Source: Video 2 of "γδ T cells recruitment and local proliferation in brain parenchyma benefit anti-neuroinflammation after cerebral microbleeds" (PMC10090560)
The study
The authors use a two-photon laser to rupture a single capillary (about 5 µm wide) in the somatosensory cortex of living mice, as a model of cerebral microbleeds, and study γδ T cells, a small subset of T cells, afterwards.

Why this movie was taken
It is part of the live imaging of γδ T cells in the brain tissue (parenchyma) around the injury, by two-photon microscopy through a cranial window. In the TCR-δ EGFP/+ reporter mice (Tcrd-H2B-EGFP allele) γδ T cells are green; blood plasma is labelled with rhodamine dextran (red). After a title card, a 3D rendered volume is shown with X, Y and Z axes in µm (Z 0 to 160) and a small overview inset at top right. Blue ellipses are author annotations. Scale bar 20 µm. The text cites this movie for imaging at 1 or 4 days after injury; which day is unsure. A related figure uses 5 min intervals, but the timing here is not stated and no clock is visible in the frames seen.

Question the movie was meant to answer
How do individual γδ T cells in the injured parenchyma behave over time?

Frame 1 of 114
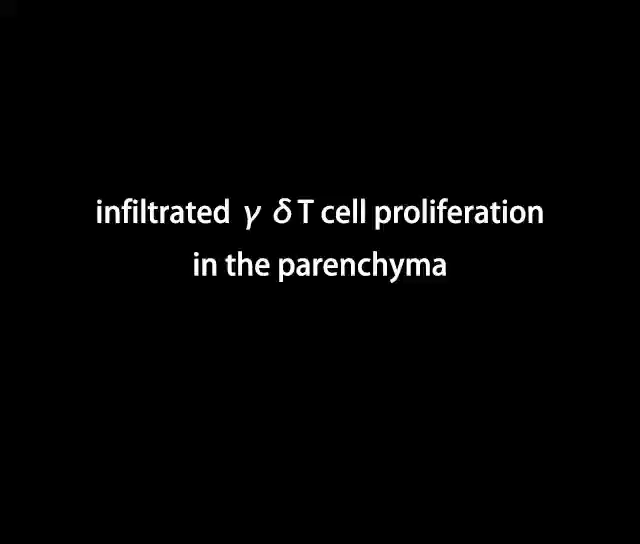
The system is the somatosensory cortex of a living mouse after one capillary, about 5 µm wide, has been ruptured by laser. Cortical capillaries normally keep plasma and most lymphocytes out of the parenchyma, because tight junctions seal the endothelium and pericytes and astrocyte endfeet support it. γδ T cells are sparse in the healthy brain and are known mainly from its meninges. Rupture lets plasma and blood cells into the tissue, and in other brain injuries microglia and damaged cells then release cytokines and chemokines that can draw in T cells. γδ T cells can respond quickly to such signals, often through IL-1β and IL-23, without classical peptide-MHC recognition.

Rhodamine dextran marks the plasma, and so the perfused vessels. The Tcrd-H2B-EGFP reporter ties EGFP to a histone, so it reports chromatin: each γδ T cell should appear as its nucleus, and a division should show as one compact body condensing and separating into two of similar size. Two nuclei that merely touch and part, or lie at different depths, could mimic this, so continuous tracking matters.

No tissue is visible yet. The title card gives the authors' reading, that infiltrated γδ T cells proliferate in the parenchyma, which the coming frames must test.

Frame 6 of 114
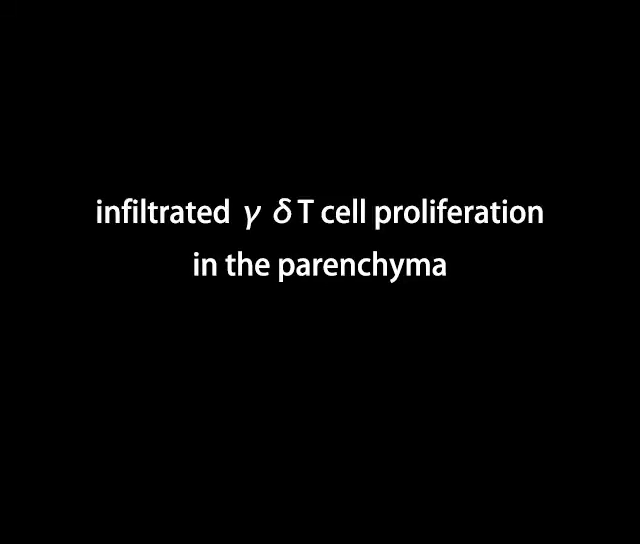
The γδ T cells and the injured cortex are still out of view: the title card is unchanged, so this interval carries no information about infiltration, movement or division, and no tissue time can be assigned to it.

The title's two claims will need separate evidence. Infiltration means the cells have left the blood and lie in brain tissue, which would be supported by EGFP-labelled nuclei sitting outside the dextran-filled vessels in all three dimensions; a movie that starts 1 or 4 days after rupture may show only where they ended up, not how they entered. Proliferation needs a nucleus seen to split. In dividing mammalian cells generally, mitosis lasts roughly an hour or less and chromosome separation only minutes, so if stacks were taken about every 5 minutes, a division would probably span only a few time points.

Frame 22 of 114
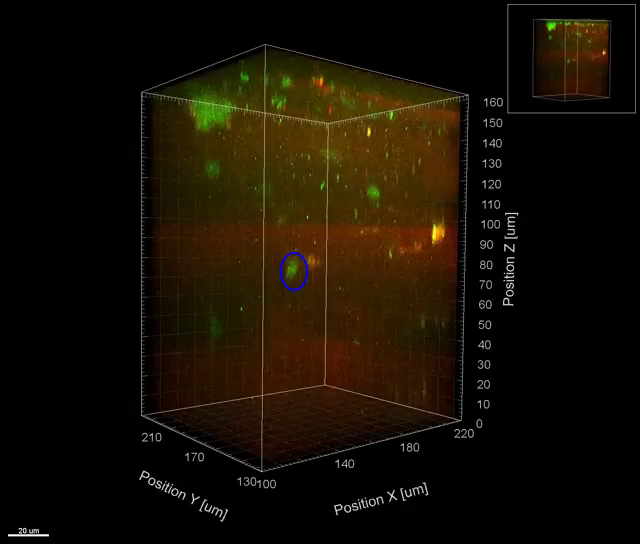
The γδ T cells now come into view as a sparse, scattered population within the injured cortex. A few rounded EGFP-positive bodies, about the size expected of lymphocyte nuclei, sit at different depths. The circled one is a single, compact body about 5 by 8 µm, so it is the candidate parent cell, with no division yet visible. Its vertical stretch is probably poor axial resolution rather than mitotic elongation.

This cell lies well inside the volume, which fits a parenchymal position. The plasma signal is mostly a diffuse haze, however, and outlines no clear vessel anywhere here, so a small capillary or perivascular location remains possible. The haze could include leaked plasma, but background would look similar.

Not every bright object need be a γδ T cell. Small spots bright in both channels are probably autofluorescent debris or phagocytes, and the brightest such body, at mid-depth near the edge of the volume, could even be the laser lesion, because a companion recording of this model labels a similar body as the injured spot. The large EGFP-channel mass near the top is probably meningeal cells or collagen signal, since another companion volume has a dense EGFP-positive layer above the penetrating vessel.

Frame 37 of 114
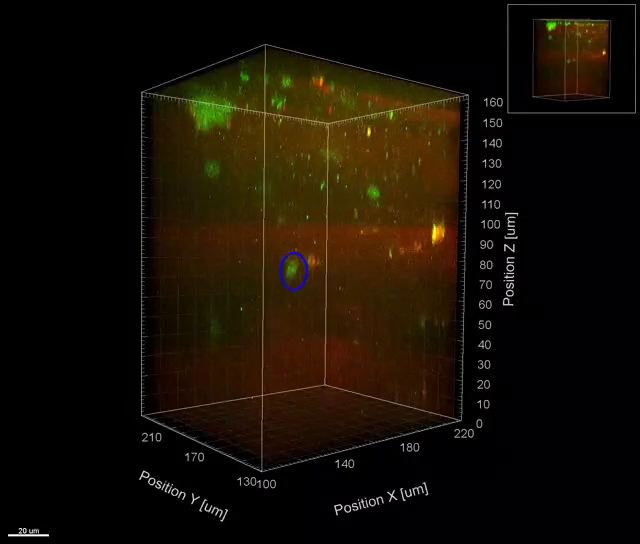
The circled γδ T cell remains one undivided nucleus, and neither it nor its neighbours show any movement, condensation or splitting. This stillness probably says nothing about their behaviour. Even the finest specks throughout the volume keep the same pattern, whereas successive stacks from a living cortex would be expected to differ at least in detector noise and slight tissue motion. The authors have most likely held a single time point so that the viewer can find the candidate parent cell, so I would not read it as arrested, resident or resting between divisions.

What the interval does give is a baseline: one EGFP-labelled chromatin body at mid-depth, with a smaller spot bright in both channels beside it. That neighbour is probably autofluorescent material or a phagocyte, and should not later be counted as a daughter nucleus.

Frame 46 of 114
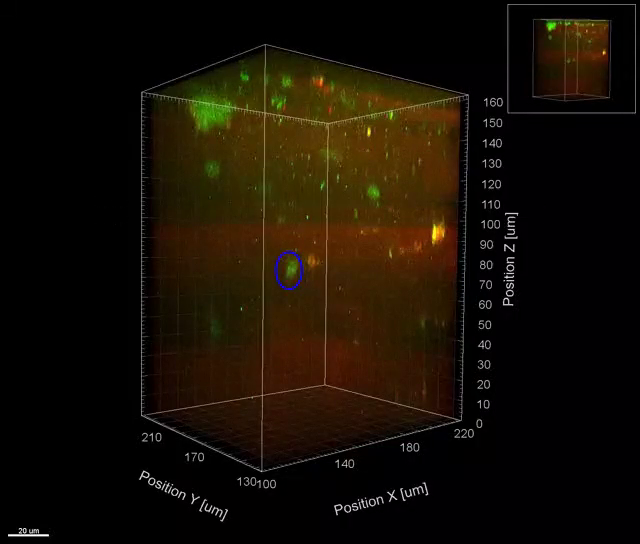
The circled γδ T cell has not moved or divided: its nucleus is still a single EGFP-labelled body, at the same distance from the dual-channel spot beside it. Only the authors' ellipse shifts slightly, right at the end of the interval, leaving the nucleus off-centre within it. That shift should not be read as migration.

The other γδ T cell candidates and the fine background pattern are also unchanged, which supports the earlier view that a single time point is being held. So this stretch adds nothing about motility or cell-cycle state. The moving annotation probably means that playback is about to start and that the cell will be followed through later time points. If so, the dual-channel spot, if it stays put, can serve as a local landmark to separate true displacement of the nucleus from drift of the whole tissue.

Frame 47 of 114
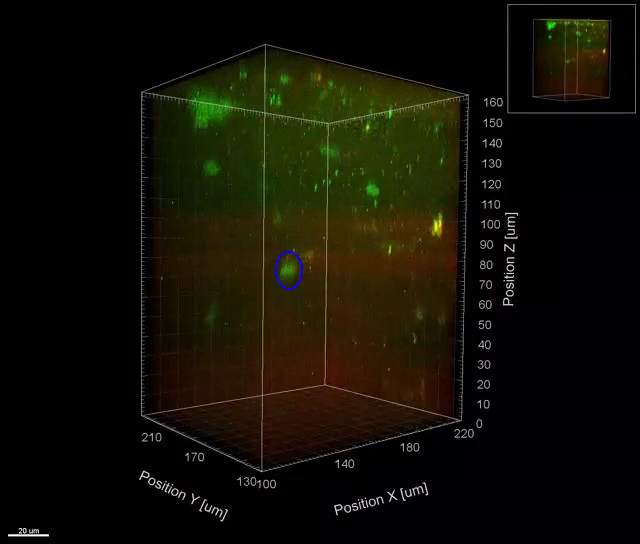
The circled γδ T cell is changing shape while staying almost in place: its nucleus is now broader and shorter, still one EGFP-labelled body, and its centre has moved only about 2 µm. The fine speck pattern has changed at last, so a new time point has been reached, which supports the earlier reading of a held image. A T-cell nucleus deforms readily as the cell squeezes or turns in tissue, and that, or early mitosis, could explain the broadening. With no distinct condensed plate or gap in the chromatin, division cannot be called.

The clearest γδ T cell candidates elsewhere shift by about 0.5-1.5 µm, so the tissue has hardly drifted, and these cells make little net movement over this unknown interval. They are better landmarks than the dual-channel spot I proposed, which has faded and changed outline. The dextran-channel haze falls by more than a third in the upper tissue while the EGFP-channel haze barely changes. Such a broad drop could come from detection or from dextran clearing, and the movie cannot separate these.

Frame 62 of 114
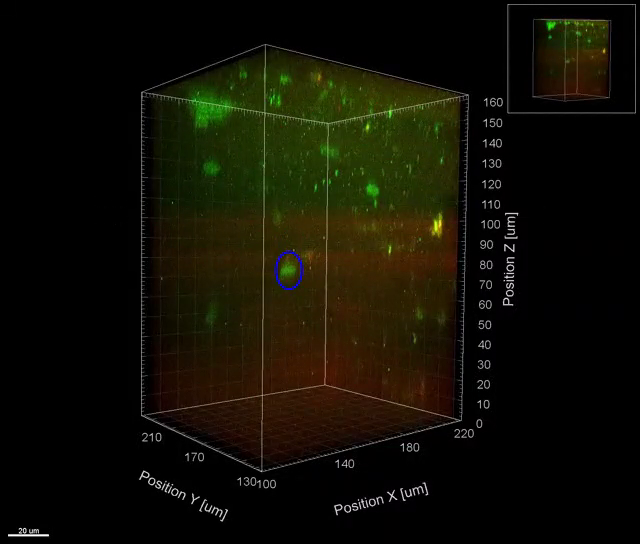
The circled γδ T cell remains a single, broad nucleus in the same place, with no second body and no gap in its EGFP-labelled chromatin. Its edge looks slightly tighter by the end, but the reference grid sharpens too, so I would not call this chromatin condensation. The other γδ T cell candidates and the fine specks also keep their pattern, so this is probably the same time point, held again. The lack of movement therefore says nothing about motility, and the persistent broad shape does not independently confirm a lasting change.

What remains open is whether this cell is preparing to divide. A cycling cell copies its DNA and makes matching histone before mitosis, so an H2B-EGFP nucleus would be expected to grow larger and brighter in total. The circled nucleus is about a quarter to a third brighter in total than at the first time point, but the clearest neighbours rose by a similar or larger fraction, so the gain is probably one of detection and is no evidence of DNA replication. Only chromatin seen separating in a later stack would decide it.

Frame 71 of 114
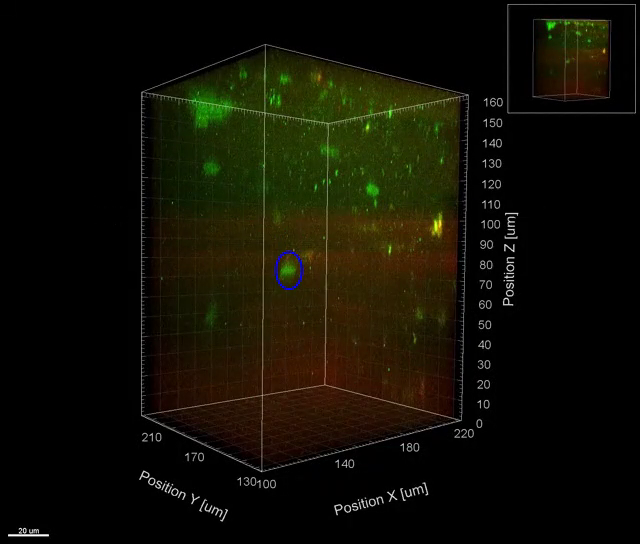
The circled γδ T cell is still one broad, undivided nucleus in the same place, and neither its EGFP-labelled chromatin nor that of the other candidates has visibly moved, condensed or split. The fine specks keep their pattern throughout and only the image grain varies, so this is most likely still the second time point, held on screen.

The evidence therefore still consists of two distinct tissue states, a compact nucleus and then a broader one, with an unknown time between them. That is too little to tell a T cell changing shape as it probes the tissue from one entering mitosis. The hold also cannot be used to time a mitotic stage, because its length reflects playback rather than how long the cell stayed in this form.

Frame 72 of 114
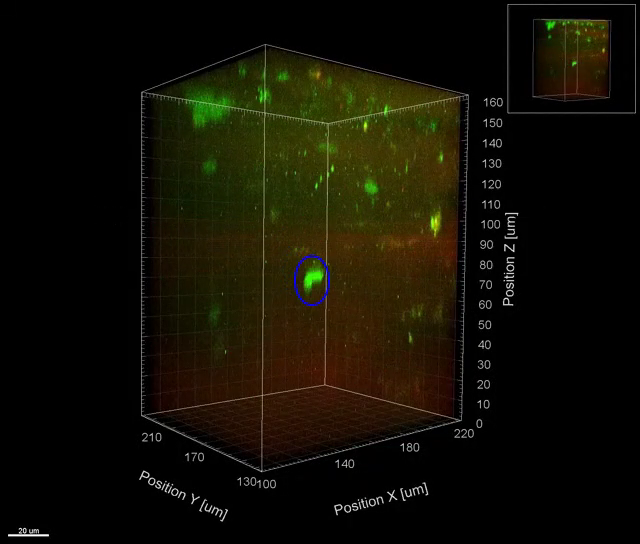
The circled γδ T cell has apparently moved and changed shape: its nucleus now lies about 13 µm away in this view, as a much brighter, bent body with two joined arms. Other γδ T cell candidates shift only about 1-1.5 µm, so tissue drift cannot explain the displacement, and my earlier impression of little net movement no longer holds for this cell, if it is the same one.

T cells crawl by actin-driven protrusion and contraction, and the nucleus bends as it is pulled through narrow spaces, which could give this form. The EGFP signal is harder to explain. The body is about 1.6 times larger in area and roughly threefold brighter in total, while neighbours do not brighten comparably. Condensing chromatin concentrates H2B-EGFP but adds none, and usually shrinks the body, while DNA replication could at most about double it. So condensation alone does not account for the change, although a more favourable depth or orientation in the rendered view could contribute. The arms could be separating chromatin, but no gap divides them.

No nucleus remains at the old site, which favours one moving cell. Still, with an unknown time between stacks, one or two brighter γδ T cells could have arrived as the first left. Migration is supported if identity holds; division is not yet shown.

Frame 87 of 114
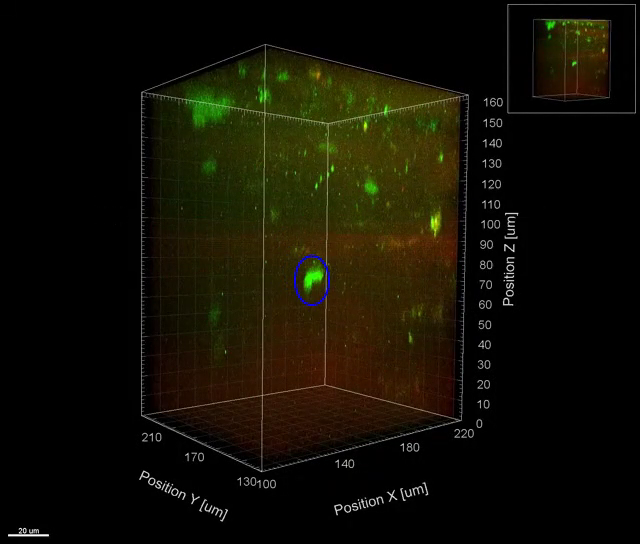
The circled γδ T cell shows no further movement or splitting: its bright chromatin keeps the same bent outline, with the two arms still joined. The other γδ T cell candidates and the fine specks are also unchanged, so this is most likely the third time point held on screen, and the stillness does not mean the cell has stopped crawling or stalled in mitosis.

The held view does allow a rough size check. The bent body spans roughly 9-11 µm, somewhat more than expected for the nucleus of a small resting T cell, though axial blur and brightness add to it. An enlarged nucleus in an activated cell, one stretched during migration, or two nuclei lying against each other could all give this size. A single compact metaphase plate fits less well, because it would usually look like a narrow, straight bar. If the arms are sister chromatin masses, they should next part into two bodies of similar size; a bent migrating nucleus should round up again as one.

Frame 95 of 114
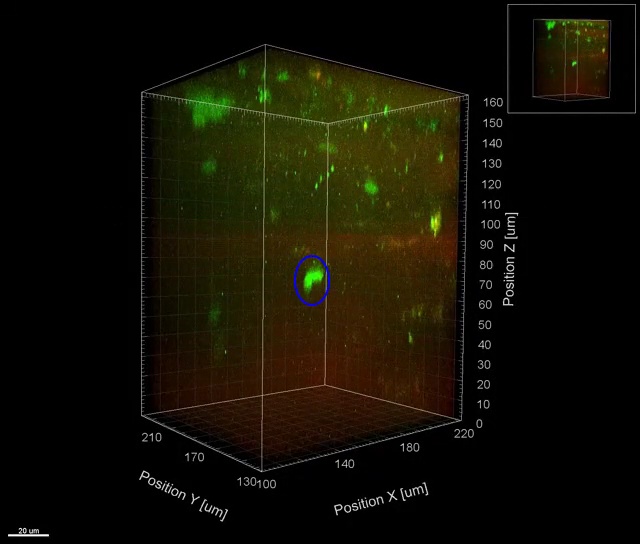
The circled γδ T cell shows no visible change: its EGFP-labelled chromatin is still one bright, bent body with no gap between the arms, and the other candidates and fine specks also keep their pattern. This is most likely still the third time point, since the first two views were each held for a similar stretch of playback. The interval therefore cannot show whether the cell paused, kept crawling or progressed through mitosis.

At its new site the nucleus still lies in diffuse dextran haze, with no plasma-filled tube visible around it. That absence says little, because the dextran outlines no clear vessel anywhere in this volume, whereas a companion volume from the same study shows vessels as sharp tubes. The cell could be crawling through parenchyma, along a perivascular space or inside a capillary too faint to see. The evidence remains three tissue states, supporting displacement and nuclear reshaping if this is one cell, but not yet proliferation.

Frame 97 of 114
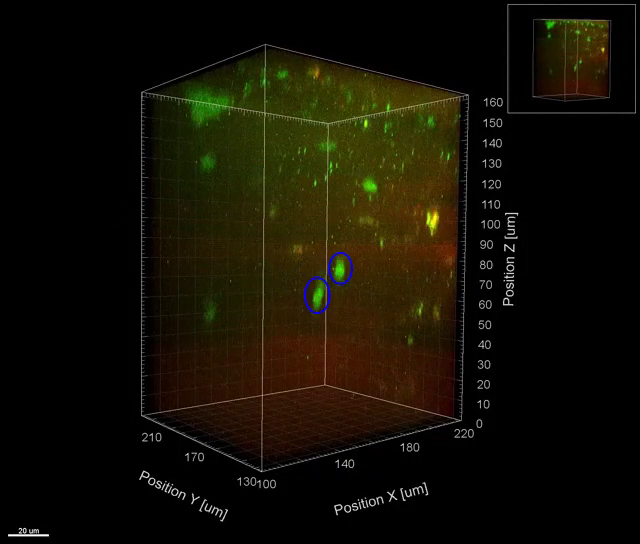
The circled γδ T cell appears to have divided: where there was one bright, bent nucleus, two separate EGFP-labelled nuclei now lie about 17 µm apart in this view, with dark tissue between them. Their total EGFP signals agree within about 10%, and together they come close to that of the bent body, as expected if its chromatin was shared between daughters. Each is smaller and dimmer than that body, while other γδ T cell candidates shift only about 1-2.5 µm and do not dim. The two-armed form could therefore have been sister chromatin masses late in mitosis, one in each arm.

This gap is wider than the spindle alone would usually produce in a lymphocyte, so daughters would probably have finished cytokinesis and begun crawling apart, though an H2B reporter cannot show the cell membrane. Both sit in the haze; the dextran resolves no vessels here, so division within the parenchyma is plausible rather than shown.

The split itself fell between stacks. Two γδ T cells that met, lay against each other and parted would give much the same total signal. In a companion recording of this model, separate EGFP-labelled cells do come to touch between stacks about 4.4 minutes apart. Each nucleus here is also brighter than the first circled one was, which a simple halving from that cell would not give. Division is supported by the even split but not proven.

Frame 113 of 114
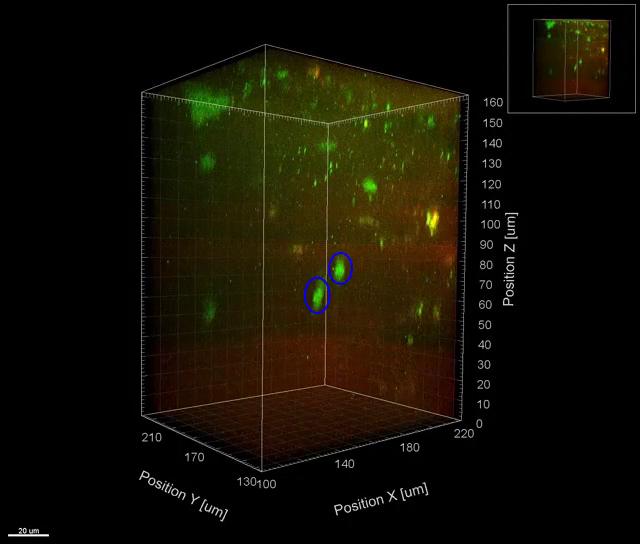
The two presumed daughter γδ T cells stay as separate EGFP-labelled nuclei, with the same shapes and gap. The other candidates and fine specks are also unchanged, so this is most likely the fourth time point held to the end. The hold cannot show whether the daughters kept crawling, settled or re-entered the cycle, and my suggestion that they had begun to crawl apart remains untested.

Overall, the movie shows four tissue states: a compact nucleus, a broader one, a displaced bright, bent one, then a pair. The last step, with its even split of EGFP, fits a division, though a meeting of two cells is not excluded. The step before it is weaker, because the bent body carried about three times the EGFP of the cell it seems to replace, so the dim nucleus may not be its parent. If it was a division, γδ T cells can add to their number inside injured cortex without further entry from blood, perhaps driven by local cytokines or antigen receptor signals. One event gives no proliferation rate, and how the parent cell entered was not seen.

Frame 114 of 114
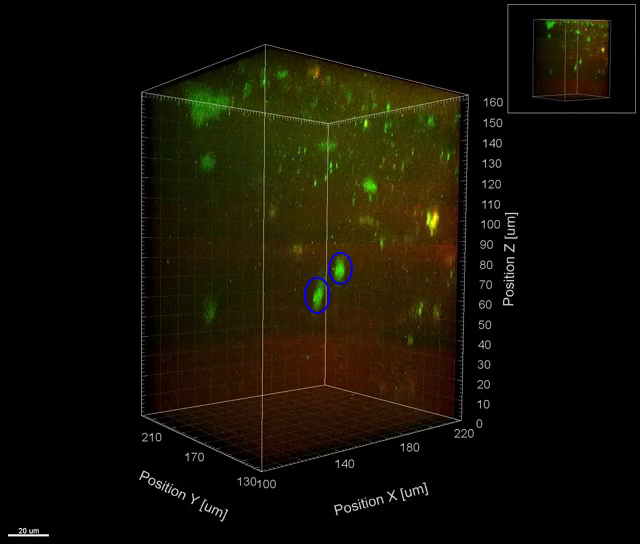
The two presumed daughter γδ T cells do not change in this last step: their EGFP-labelled nuclei keep the same shapes and spacing, and the other candidates stay where they were. This is most likely the same fourth time point, so it adds nothing about whether the daughters keep crawling, settle beside each other or enter another cycle.

The movie therefore ends with division of one γδ T cell in injured cortex as the best-supported reading, resting on a single step from one bright, bent nucleus to two similar, dimmer ones. More closely spaced stacks showing the chromatin condense and part, or a cell-cycle marker such as Ki-67 or EdU uptake in these cells, would separate this from two cells meeting and leaving. The signals that might drive such a division, and how often it happens around the ruptured capillary, lie outside what this movie shows.

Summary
Rupture of a cortical capillary breaches the blood-brain barrier, and the resulting inflammation can draw in γδ T cells. In this reporter, H2B-EGFP marks their chromatin, so it shows nuclear movement and division but not the cell membrane. The movie probably holds four stacks on screen; the real intervals are unknown, so only frame numbers can be given.

In the first (frames 22 to 46), the circled cell has one compact nucleus deep in the tissue. In the second (47 to 71) that nucleus is broader but almost in place. In the third (72 to 96) a bright, bent, two-armed body lies about 13 µm away, while other γδ T cell candidates shift only about 1-1.5 µm. In the fourth (97 to 114) two similar, dimmer nuclei lie about 17 µm apart and share the EGFP almost equally. Division of the bent body probably explains the last step; whether that body is the cell circled at first is less sure, because its total EGFP is about three times higher.

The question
The movie answers the question partly. It supports one γδ T cell dividing within injured cortex, and probably moving first, while the other candidates stay nearly still. Movement rests on the step from frame 71 to 72, and division on the step from 96 to 97, where one bright body is replaced by two.

No frame shows the chromatin parting, so two cells meeting and leaving remains possible. Parenchymal position is likely but not shown, because the dextran signal is haze that resolves no vessels, unlike a companion volume from this study. Entry from blood is not seen. One event, without a clock, gives neither a speed nor a rate of proliferation.

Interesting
First, the circled cell moves while its neighbours barely do. This could mean that recently activated cells roam while others are settled, or that some neighbours are not γδ T cells. I am fairly sure of the displacement if identity holds, and unsure of the cause. Tracking many cells with a second T-cell marker at short intervals would test it.

Second, the EGFP total roughly triples when the bent body appears, while neighbours do not brighten comparably. Condensation concentrates H2B-EGFP without adding any, so either the first cell was dimmed by depth or orientation in this view, or one or two brighter cells took its place. I am fairly sure of the mismatch and unsure of the cause. Stacks every minute or two with a membrane label, and integrated EGFP per nucleus in the raw volumes, would separate these.

Third, the presumed daughters are already well apart. Early dispersal could spread a γδ T cell clone through the injured tissue, but cells in a companion recording come to touch between stacks about 4.4 minutes apart, so two unrelated cells could also give a pair. I am sure of the gap but not of kinship. Photoconverting single parents, following the daughters for hours and sequencing their T-cell receptors would test this.

